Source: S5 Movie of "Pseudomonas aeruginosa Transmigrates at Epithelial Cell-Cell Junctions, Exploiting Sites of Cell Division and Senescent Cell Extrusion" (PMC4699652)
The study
The authors infect cultured epithelial monolayers with fluorescent P. aeruginosa and film them live, to study how the bacteria cross a cell layer, how they behave beneath it, and what the type 3 secretion system (T3SS), pili and flagellum contribute.

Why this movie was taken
It monitors T3SS toxin injection into living cells. A confluent MDCK monolayer was infected for 3 h with mCherry-labelled CHA bacteria secreting an ExoS toxin-beta-lactamase fusion, then loaded for 90 min with CCF2, a substrate whose fluorescence changes from green to blue when cleaved. Green: uninjected cells; blue: injected cells. Bacteria imaged in the basal compartment are coloured red; in the matching figure, bacteria and bacterial aggregates at the apical side are coloured yellow. Single-panel merged wide-field view, 20x objective. Six frames; printed clock 00:00 to 00:50, probably h:min after CCF2 loading (unit not printed). No scale bar in the frames.

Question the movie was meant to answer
Which cells receive toxin, when, and how do their positions relate to those of the bacteria over time?

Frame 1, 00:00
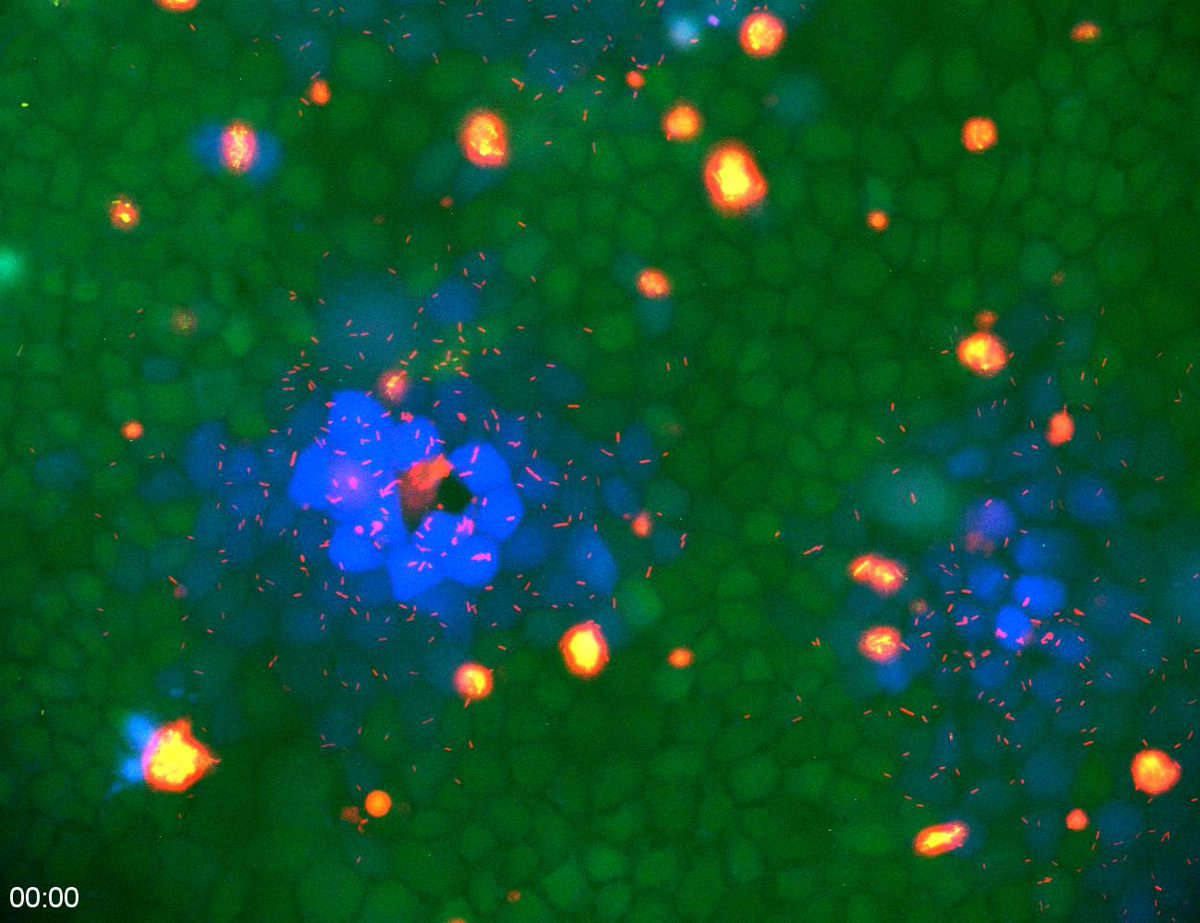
The MDCK cells form a polarised sheet whose tight junctions separate an apical from a basal compartment and normally keep bacteria on the apical side. *P. aeruginosa* that touches a host cell can assemble its T3SS needle and push toxin straight into the cytosol. Here the toxin is an ExoS-beta-lactamase fusion, so an injected cell cleaves its CCF2 and loses energy transfer between the two fluorophores. Because the enzyme keeps cutting, the signal is a cumulative record of injection and lags behind the contact itself.

Three hours of infection plus loading have already produced local breaches. Most cells still hold intact CCF2, but a rosette of strongly injected cells surrounds a gap in the sheet, beside a dense mCherry mass that may be a dying cell or packed bacteria. Single basal rods lie beneath the rosette and fan out under neighbours with weaker cleavage, and a smaller focus elsewhere shows the same pairing. This fits entry at the gap followed by injection from below, although one frame cannot give the order. Large apical aggregates, possibly attached to extruded cells as reported for this species, mostly sit over uninjected cells; a few have injected cells next to them. Apical contact alone therefore seems a poor predictor of injection.

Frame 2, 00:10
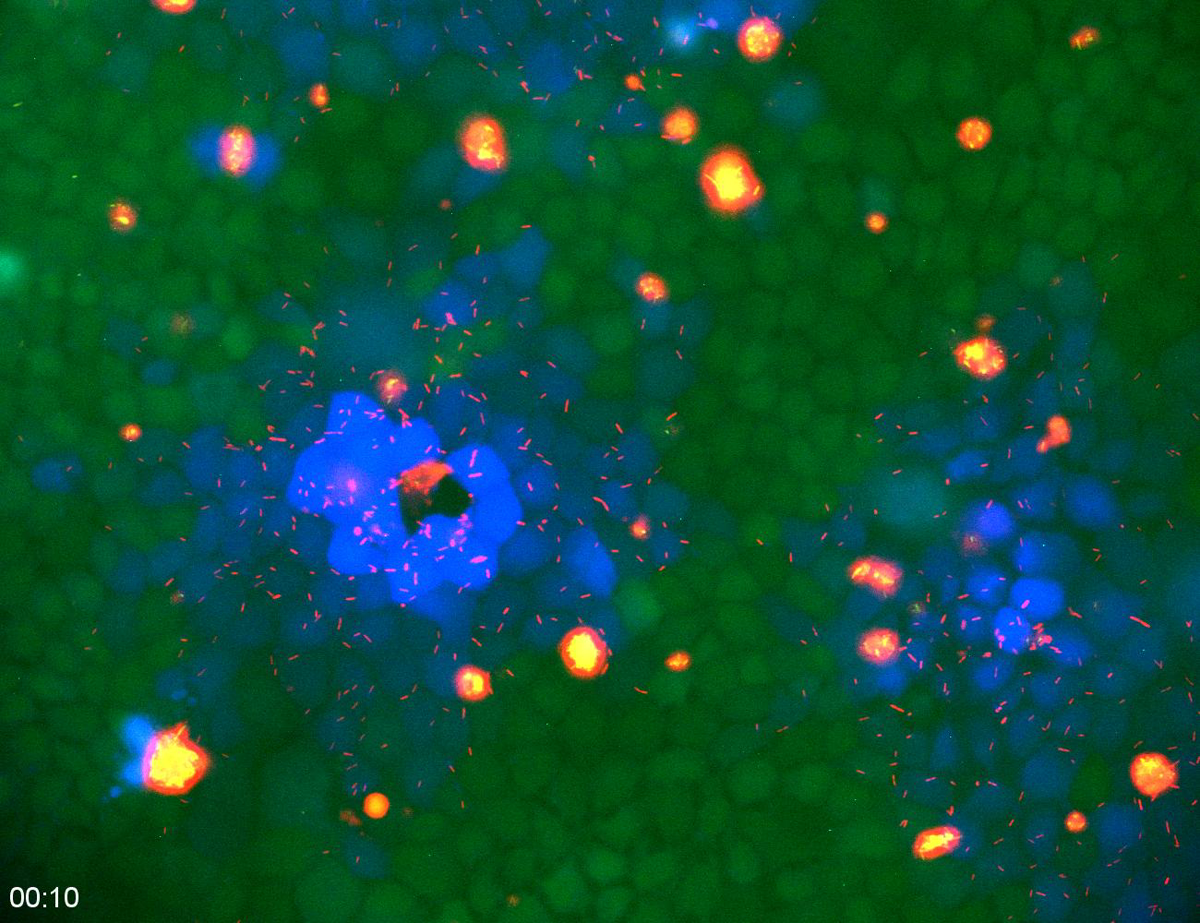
Toxin injection is spreading outward beneath the sheet. Within ten minutes, cells bordering both foci that held mostly intact CCF2 show cleavage, including a group beyond the rosette and a fringe at the second focus where basal rods now lie. Weakly converted cells in the second focus and on the rosette's far flank have deepened, as has a patch at the top edge that also overlies rods. Some of this deepening must be enzyme already delivered still cutting substrate, so new injections cannot be counted exactly.

Most rods have changed position, consistent with motile bacteria exploring the basal space, whereas a few under strongly injected cells have stayed put, probably attached. T3SS toxin injection in epithelia is reported to act mainly on basolateral membranes (PMC10062669). Cells under most apical aggregates still hold intact CCF2, which strengthens the earlier reading.

The mCherry mass filling part of the gap has thinned, exposing more of the opening, but the ring of cells around it keeps the same outline. The neighbours are therefore neither closing the breach nor pulling farther apart. ExoS disrupts actin and junctions and limits cell migration through its GAP and ADP-ribosyltransferase activities (PMC10062669); if the fusion retains these, that could explain the failure to close.

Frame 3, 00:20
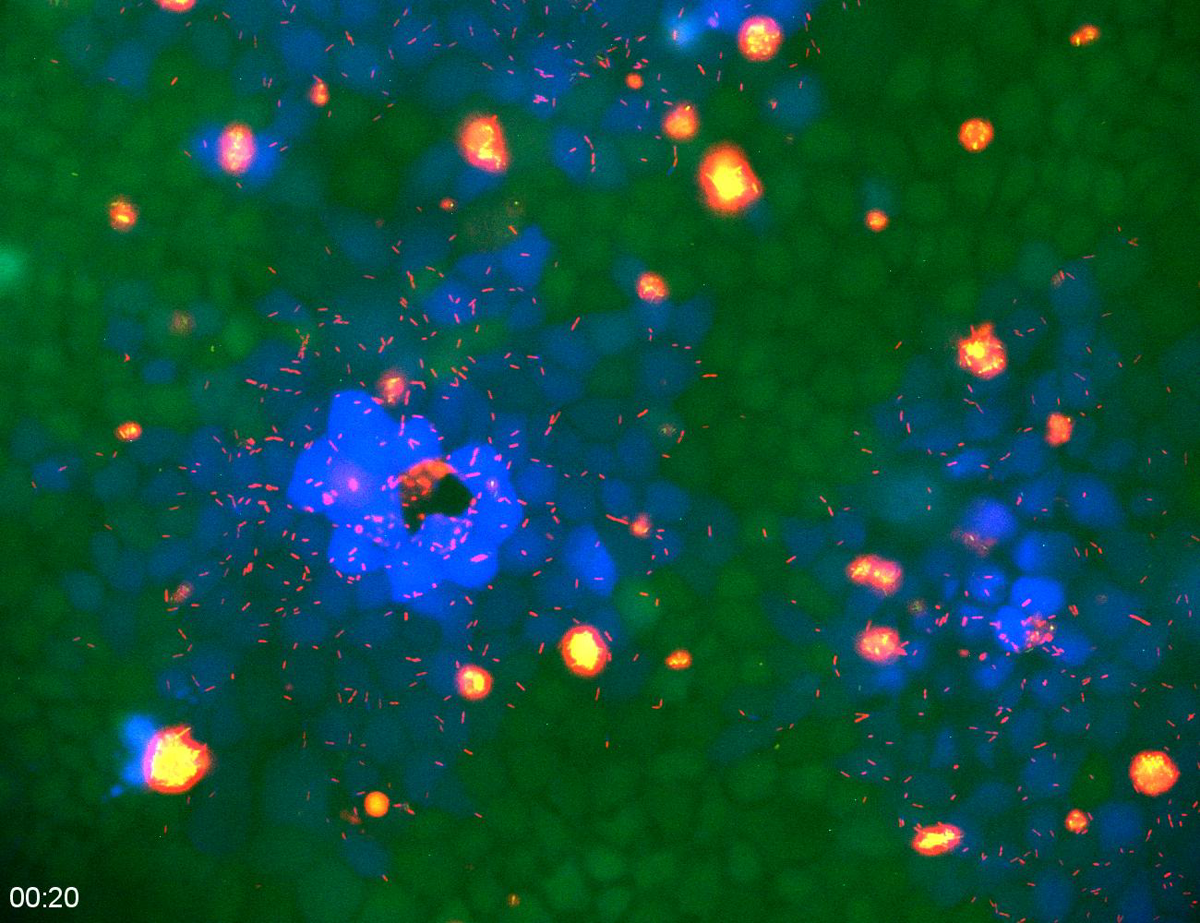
The injection zone keeps advancing with the basal bacteria. Rods now lie farther from the rosette, especially toward the large apical aggregate above it, and from the top patch, where cleavage is rising fastest, they have moved under a cell that has become clearly cleaved. Cells farther out on the rosette's left side have deepened too, whereas those directly against its left edge have stopped gaining product. Most cells in rod-free areas still hold intact CCF2, even beneath apical aggregates. Rods do not guarantee an immediate signal, though: a few cells just outside the rosette remain largely uncleaved with rods nearby. They may have no productive contact yet, or too little delivered enzyme to show.

About a third more rods are visible than ten minutes ago, probably from division, continued entry or both; swimming through the focal plane could also contribute.

The rosette has barely changed. Its product signal is at the display ceiling and its CCF2 may be nearly exhausted, so it can no longer reveal further injection. The gap stays open with the same outline. Its bacterial mass looks more broken up, with rods along the margin, so bacteria may be dispersing from it.

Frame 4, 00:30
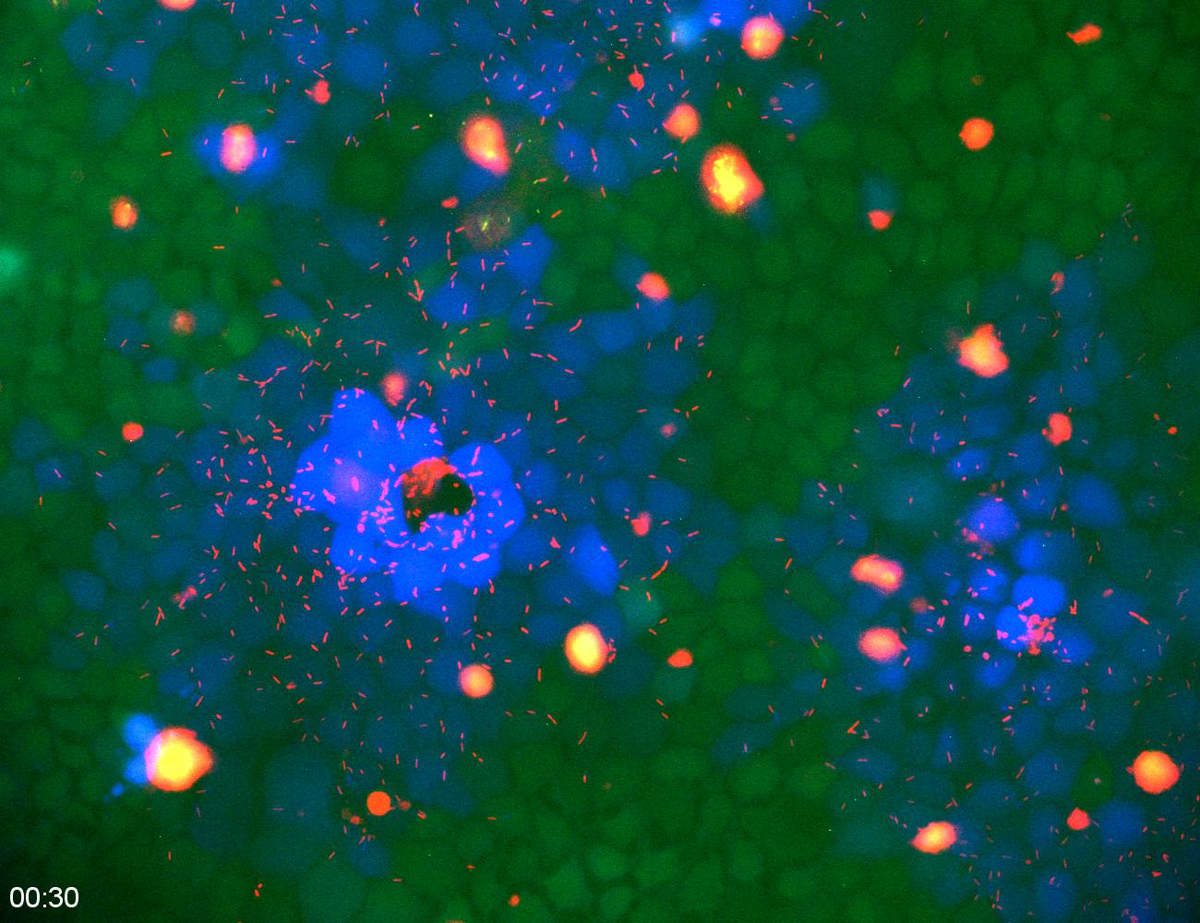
The injected zones are beginning to join. Cells above the rosette and in the top patch have deepened until cleavage runs between them, and at the narrowest point of the strip separating the two foci a cell has roughly doubled its product, so a faint bridge is forming. The rest of the strip has few rods and keeps mostly intact CCF2. Delivered enzyme still cutting CCF2 probably contributes alongside new injections. A few cells just outside the rosette remain less cleaved than their neighbours despite ten more minutes with rods nearby, so proximity alone does not ensure a rapid signal; poor CCF2 processing or low delivery are possible reasons.

A single cell beside a small isolated apical aggregate is also steadily gaining product, with no basal rods visible near it and intact neighbours. Bacteria of that aggregate probably inject it directly, either through its apical membrane or at a weak junction beneath the aggregate.

Rods are denser beneath the rosette, especially along the gap's lower margin and left flank. Division or dispersal from the mass in the gap could supply them, though apical aggregates look softer, so a lower focal plane may also reveal more.

Beyond the rosette, a hazy spot carrying apical bacteria has become clearer, possibly a new aggregate forming on a dying or extruding cell. The gap remains open.

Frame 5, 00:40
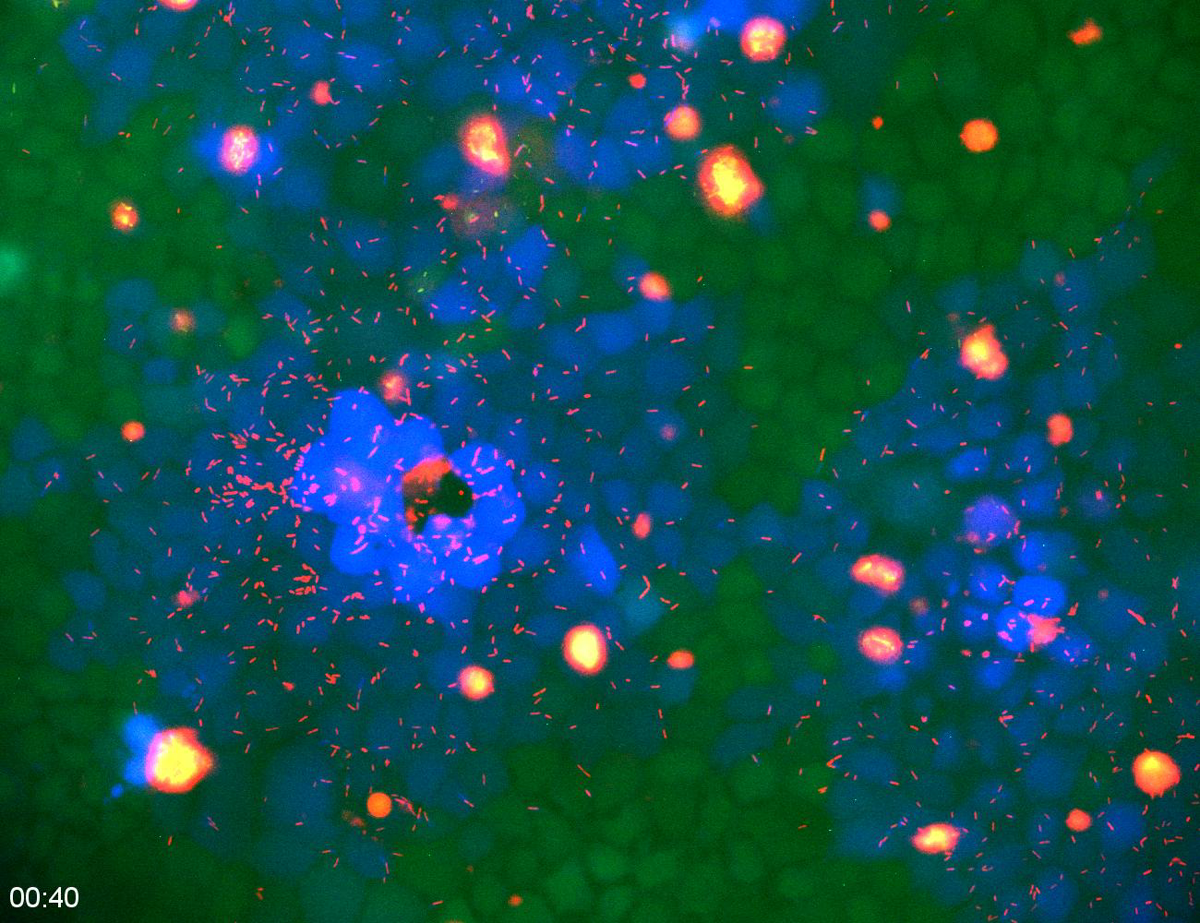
The two injection zones now meet. At the narrowest point between them a bridge of one or two cells has become clearly cleaved, splitting the former corridor into two uninjected pockets, and cleavage is also reaching new cells at the second focus's upper edge, where rods have arrived. Most cells in rod-poor regions still hold intact CCF2, but the single cell beside the isolated apical aggregate has deepened again with no rods near it.

One injected cell in the second focus has reversed: it has lost about a quarter of its product signal while its neighbours kept gaining, and rods now lie over it. Cleaved dye is probably leaking through a damaged membrane, which would make it a dying cell; detachment or rounding could also dim it. Close by, loose rods have packed into a compact mass.

Rods have multiplied most on the rosette's left flank, where they form a dense patch, probably through division plus local recruitment or retention. Apical aggregates look sharper, not softer, so a lower focal plane is an unlikely explanation for this rise. Product in the cells above the patch is almost level with where it began. Their intact-CCF2 signal is already as low as in brightly converted cells, so they have probably used most of a small dye load and can no longer report further injection.

The partly cleaved cells above the rosette are slowly deepening. The gap persists with little change. The hazy spot I suggested was a new aggregate has not grown, which weakens that idea.

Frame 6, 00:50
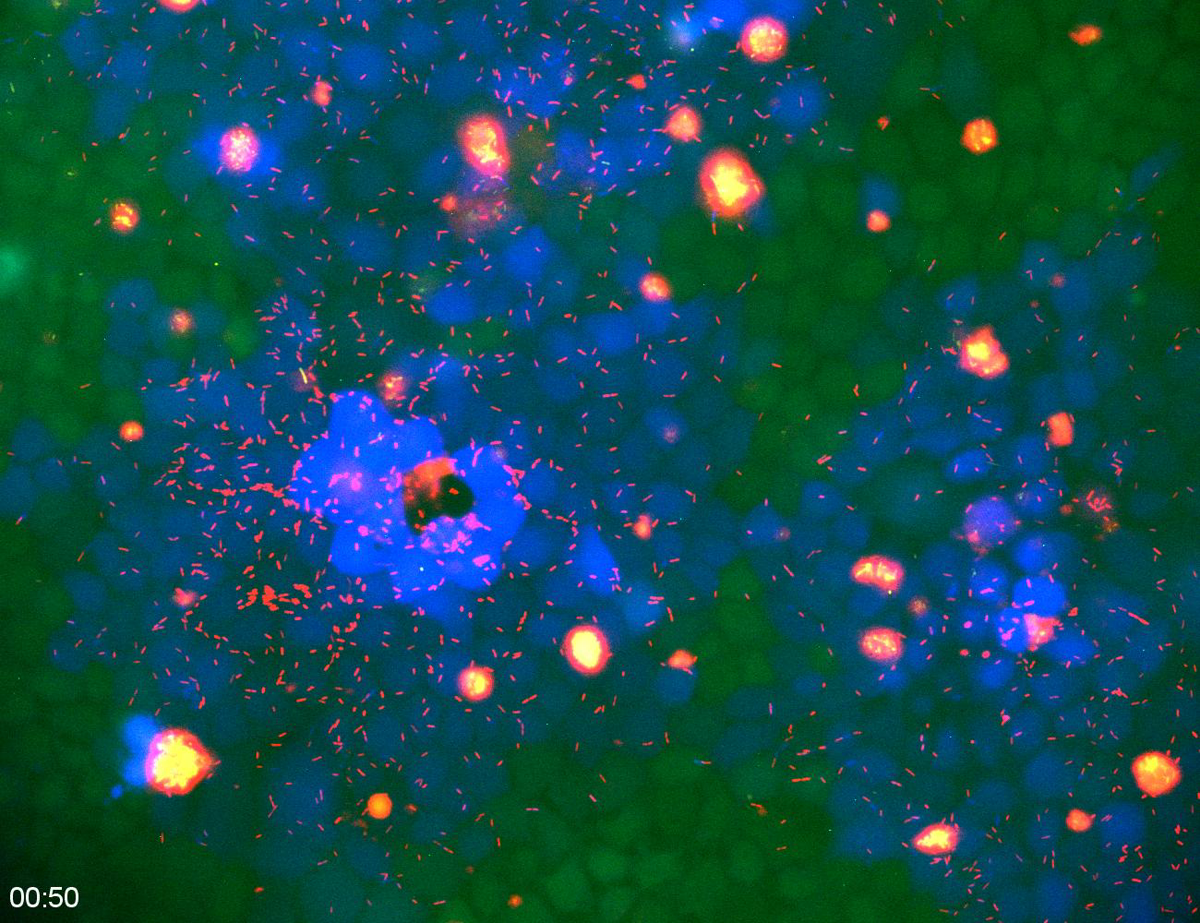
The injected territory is still expanding with the basal bacteria, in small steps. Rods have gathered beyond the rosette's upper left edge, and cells there that were already partly cleaved have gained more product. The bridge between the two foci has deepened and cleavage is eating into both remaining pockets, whose rod-poor centres still keep intact CCF2; the two zones are joined but not fully merged.

The dimming cell of the second focus has lost about half its product since it began to fade, and rods are now packed over its position. This strengthens the reading of a cell whose membrane has failed and which bacteria are colonising, though a wide-field view cannot tell rods inside it from rods beneath it.

The dense left-flank patch has spread outward, while rods below it have packed into a tight cluster. Division of attached bacteria plus recruitment could build such a cluster, with motile rods seeding new areas. The cells above both gain little further product, as expected if little CCF2 is left in them. The gap persists with the same outline, still partly filled by bacteria. The hazy spot beyond the rosette now holds more mCherry, so colonisation there is again plausible.

Across the movie, new cleavage mostly follows basal rods outward from breaches, and only a few apical aggregates still sit over uninjected cells. This supports predominantly basolateral injection. The lone cell converted beside a rod-free apical aggregate shows that such aggregates can also deliver toxin locally.

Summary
MDCK tight junctions separate apical from basal surfaces, and *P. aeruginosa* uses its T3SS to push ExoS-beta-lactamase into cells it contacts. The enzyme cleaves CCF2, leaving a cumulative, delayed record of injection. At 00:00 strongly injected cells already ringed a gap, rods lay beneath them and weaker cleavage surrounded them; a second focus and a top patch showed similar pairing. By 00:10–00:20 cleavage had reached bordering cells as rods spread, fastest around the top patch. From 00:30 the zones began to join, and by 00:40 a bridge of cleaved cells linked the two foci, leaving uninjected pockets on either side. The share of the field where product outshines intact CCF2 rose from about 14% to 50%, partly through continued enzyme activity, while visible rods increased roughly 2.5-fold, probably through division plus further entry. The gap kept the same outline and never closed; only the bacterial mass in it thinned by 00:10. From 00:40 one injected cell in the second focus lost its product and became packed with rods, probably a dying cell. Injection appears mainly basolateral. The initial breach and first injections preceded the movie.

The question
Partly answered. Cells around breaches and above basal rods receive toxin, in an expanding zone. At 00:00 the strongest conversion is at the gap; 00:10 and 00:20 show the clearest spread to neighbours, and 00:30–00:50 show the zones joining. Within one or two cell widths of the injected zone, uncleaved areas with rods gained clear product more often than rod-free areas in every interval, so the link is not just nearness to the breach. A few isolated apical aggregates sit over intact CCF2 throughout, but most are overtaken as the zone spreads. One small aggregate gives the exception: a single cell beside it converts steadily with no basal rods nearby, so local delivery from apical aggregates also seems to occur. Exact timing stays unresolved: the reporter lags, frames are ten minutes apart, and injection began before filming. Wide-field association cannot prove which bacterium injected which cell.

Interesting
1. The rosette stays sharply brighter than its left-hand neighbours, although rods become dense beneath them. The neighbours' product is nearly level for the whole movie and their intact-CCF2 signal is already low, so they have probably spent a small dye load rather than escaped injection. The plateau is clear, its cause uncertain. Ratiometric imaging with a loading control and T3SS promoter reporters could test this.

2. Basal rods shift from scattered to clustered: loose rods in the second focus gather by 00:30 and form a compact mass by 00:40, and a tight cluster forms below the rosette's left flank by 00:50. Near the first, an injected cell loses half its product between 00:30 and 00:50 as rods pack over it, so failing cells may become niches. Clustering and dye loss are fairly certain, cell death and the bacteria's exact location are not. A membrane-integrity dye, confocal stacks, and pilus or flagellum mutants could separate microcolony growth, recruitment and entry.

3. The lone cell beside a small apical aggregate converts while its other neighbours do not. It may be injected through its apical membrane, or at a loosened junction under the dead cell to which such aggregates often attach (PMC5158079). The conversion is clear, the route is not. Confocal stacks with a junction marker would test it.

4. The hazy spot beyond the rosette's top, first visible at 00:20, is slightly richer in mCherry at 00:50 than at 00:30. Bacteria may be colonising a dying or extruding cell; confidence is low. Membrane-integrity dye with z-stacks would test it.

